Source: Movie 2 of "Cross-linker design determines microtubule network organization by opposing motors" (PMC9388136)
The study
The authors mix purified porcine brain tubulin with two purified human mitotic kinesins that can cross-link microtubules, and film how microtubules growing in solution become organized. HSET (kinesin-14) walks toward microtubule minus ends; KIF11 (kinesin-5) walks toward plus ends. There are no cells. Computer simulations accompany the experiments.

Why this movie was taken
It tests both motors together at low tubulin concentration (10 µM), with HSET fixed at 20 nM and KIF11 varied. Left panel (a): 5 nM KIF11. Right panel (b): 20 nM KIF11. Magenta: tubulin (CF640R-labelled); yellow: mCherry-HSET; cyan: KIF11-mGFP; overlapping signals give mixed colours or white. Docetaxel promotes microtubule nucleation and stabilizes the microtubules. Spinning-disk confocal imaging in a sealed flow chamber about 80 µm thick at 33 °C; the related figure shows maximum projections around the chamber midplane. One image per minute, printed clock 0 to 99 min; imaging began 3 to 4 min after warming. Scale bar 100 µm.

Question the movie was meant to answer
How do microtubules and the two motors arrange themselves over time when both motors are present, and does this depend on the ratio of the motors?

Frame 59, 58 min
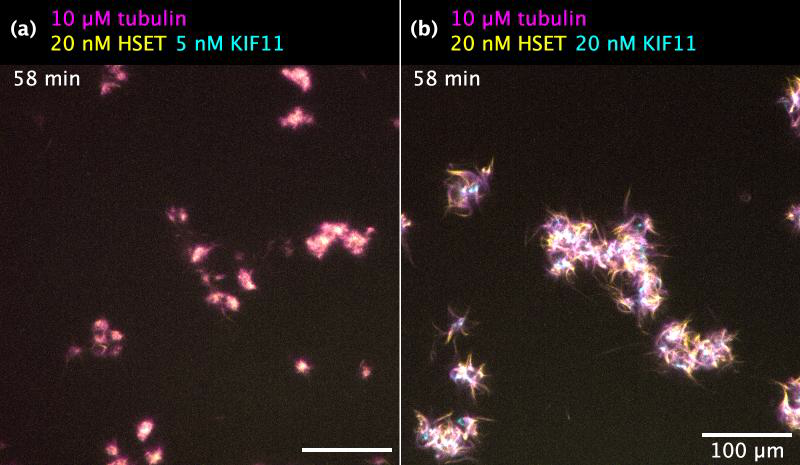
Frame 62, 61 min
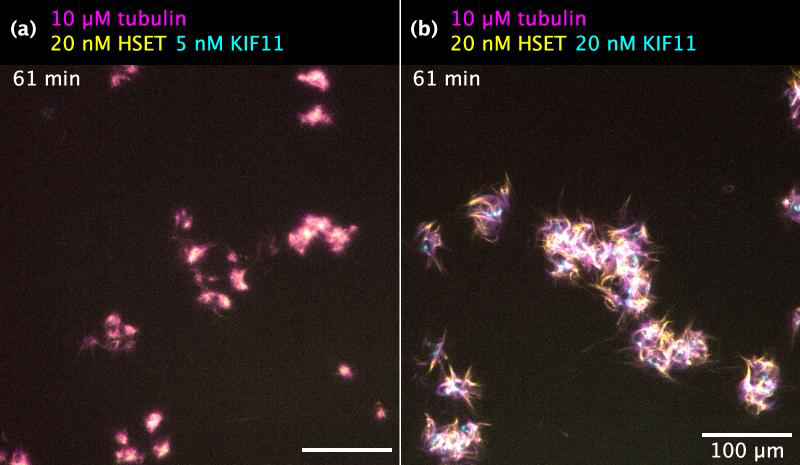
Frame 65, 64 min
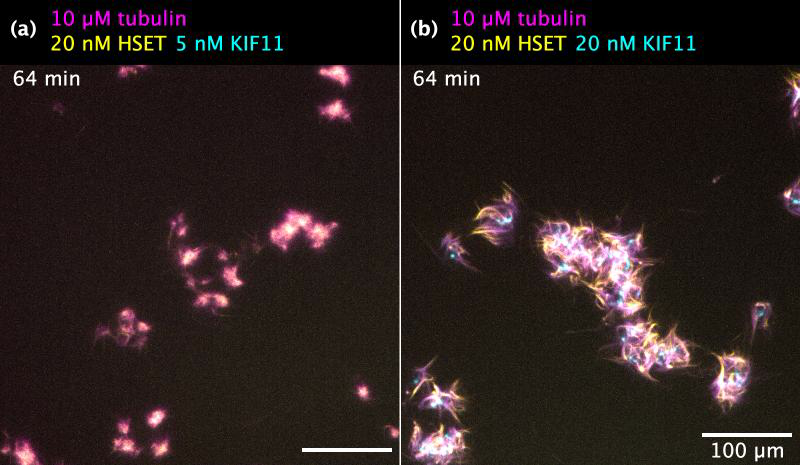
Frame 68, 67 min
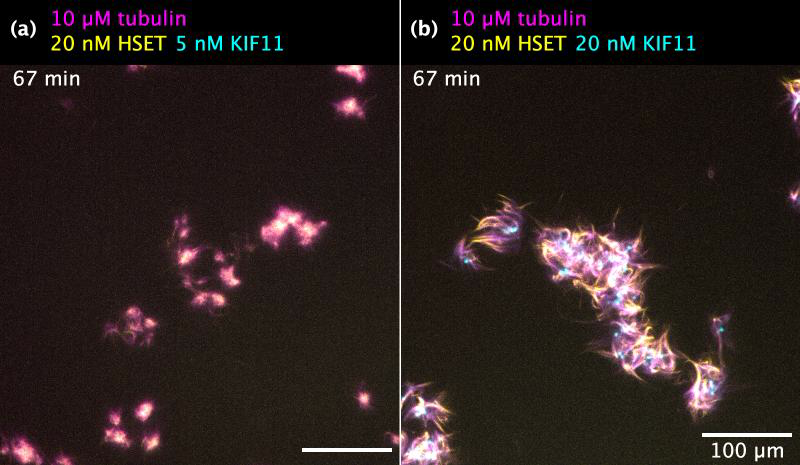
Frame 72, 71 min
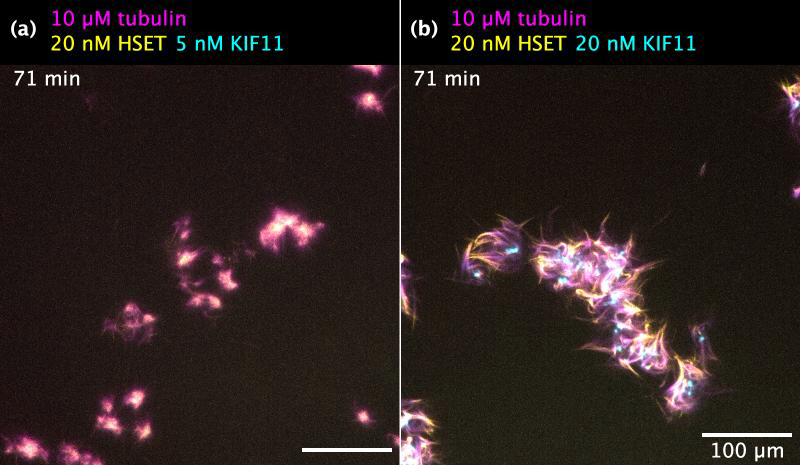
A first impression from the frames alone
Motor layout inverts between mixtures: HSET-bright centres at low KIF11, KIF11 foci with HSET-tipped outer bundles at equal motor. Seen: at 20 nM KIF11, KIF11 sits in discrete foci while HSET is strongest toward the outer tips of bundles whose bases are tubulin-rich. At 5 nM, the late large clump has an HSET-bright core with tubulin-rich, HSET-poor rays. Established: HSET walks to minus ends and KIF11 to plus ends. Inference: the minority polarity of the centre may switch with KIF11 level, so that the motor that wins the centre sets the polarity of the whole structure. The layout change is clear; polarity is a guess, and total motor also changes.

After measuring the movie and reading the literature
The motor balance decides where HSET gathers
When the plus-end motor KIF11 is scarce, the minus-end motor HSET gathers at the centre of microtubule clumps, but at equal amounts HSET is relatively enriched at the rim around a KIF11-rich interior; the source paper already reports and draws this.

Two tests the interpretation needs are missing: microtubule ends were not marked in these mixtures, and total motor was not held constant. Neither can be done on this movie. What can be measured is where each motor sits.

HSET walks to minus ends and KIF11 to plus ends. The first reader saw their layout invert between mixtures. For HSET this holds. I separated the overlay colours and compared HSET with tubulin at the core and edge of each separate object, in unclipped pixels. With 5 nM KIF11, HSET is relatively richer in the core in 5 of 5 objects at the end of the movie (5 of 6 at frame 84). With 20 nM KIF11, it is richer in the core in 0 of 5 objects at frame 60, in 0 of 2 at frame 68, and in the one clump left, never afterwards. At frame 40 the equal mixture had no order (6 of 12), so the layout there develops later. Two free stars show it plainly: KIF11 falls away from the focus while HSET rises towards the bundle ends.

Three results narrow the claim. KIF11 relative to tubulin also rises inward at 5 nM, in 5 of 5 objects, so KIF11's order does not invert; colour clipping may contribute, and the paper's separate channels show HSET-yellow cores. At single KIF11 foci in the equal mixture, HSET is depleted in only 39 of 110 focus-frames, so the neat star picture is not general inside the clump. And in the merged clump HSET is brighter in the core than at the edge in absolute terms; only its ratio to tubulin is higher at the rim.

The likeliest cause is that the winning motor gathers its own ends. At the same tubulin level, the paper's single-motor controls give HSET-centred and KIF11-centred asters. End identity in the mixtures remains inferred; marked seeds were used only in 35 µM networks. That one centre sets the polarity of a whole structure is untested.

The paper states the layout and the inference: central HSET at low KIF11, central KIF11 with peripheral HSET at equal amounts, and the ratio deciding the winner. Figure 2A shows these fields, Figure 2B draws the switch, and Figure 3A shows the equal mixture again. Earlier single-motor work and later simulations fit. Only object counts and radial ratios are added here, from one field per mixture.

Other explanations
1. Display scaling or clipping makes the HSET inversion (about 5%). For: heavy core clipping. Against: opposite slopes in unclipped pixels and in lightly clipped objects (5 nM, 0.65 to 0.71 with 2% clipped; 20 nM, 0.82 to 0.65 with 0%, frame 60); the authors' separate panels agree. It may explain the KIF11 rise at 5 nM.
2. Total motor (25 against 40 nM) rather than ratio (about 5% as main cause). For: not held constant. Against: each motor alone takes its own centre. Not excluded by this movie.
3. KIF11 aggregates mark foci without gathering plus ends (about 10%). For: cyan specks exist before sorting (supplied frames, 0 and 25-28 min), and HSET is not depleted at most foci (39 of 110). Against: KIF11/tubulin rises inward in all 5 objects at frame 60, and free stars radiate from foci.
4. Different maturity of the two mixtures. Against: the slopes are opposite from frame 60 to 100, not one lagging the other.

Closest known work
Nearest: PMC9388136 (source; opened): same movie, same motor layouts, same inference about ends and ratio. Left as new: only my object counts and radial ratios, and the note that HSET is not depleted at most KIF11 foci in projection.
PMC6198040 (Roostalu 2018; opened, passages): KIF11 alone makes asters, plus ends inward inferred from central motor; HSET alone makes asters. No mixture in the passages read.
PMC11962486 (2025; opened, passages): simulated kinesin-5 with HSET; minus ends lie further out than plus ends when kinesin-5 wins. Simulation with a nucleation source, not this assay.
PMC6037785 and PMC12516129 (abstracts only): HSET-alone minus-end asters; Xenopus extract asters with most plus ends at the centre through MKLP2.

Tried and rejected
A general claim that HSET is poor at every KIF11 focus: rejected, 39 of 110 focus-frames. A claim that both motors swap order: rejected, since KIF11/tubulin rises inward in both mixtures. Absolute brightness in cores: not used, clipped. Apparent KIF11 at the 5 nM HSET peaks: not trusted, those pixels are 60-88% clipped. Movies 1, 3 and 4 as controls: they do not colour both motors.

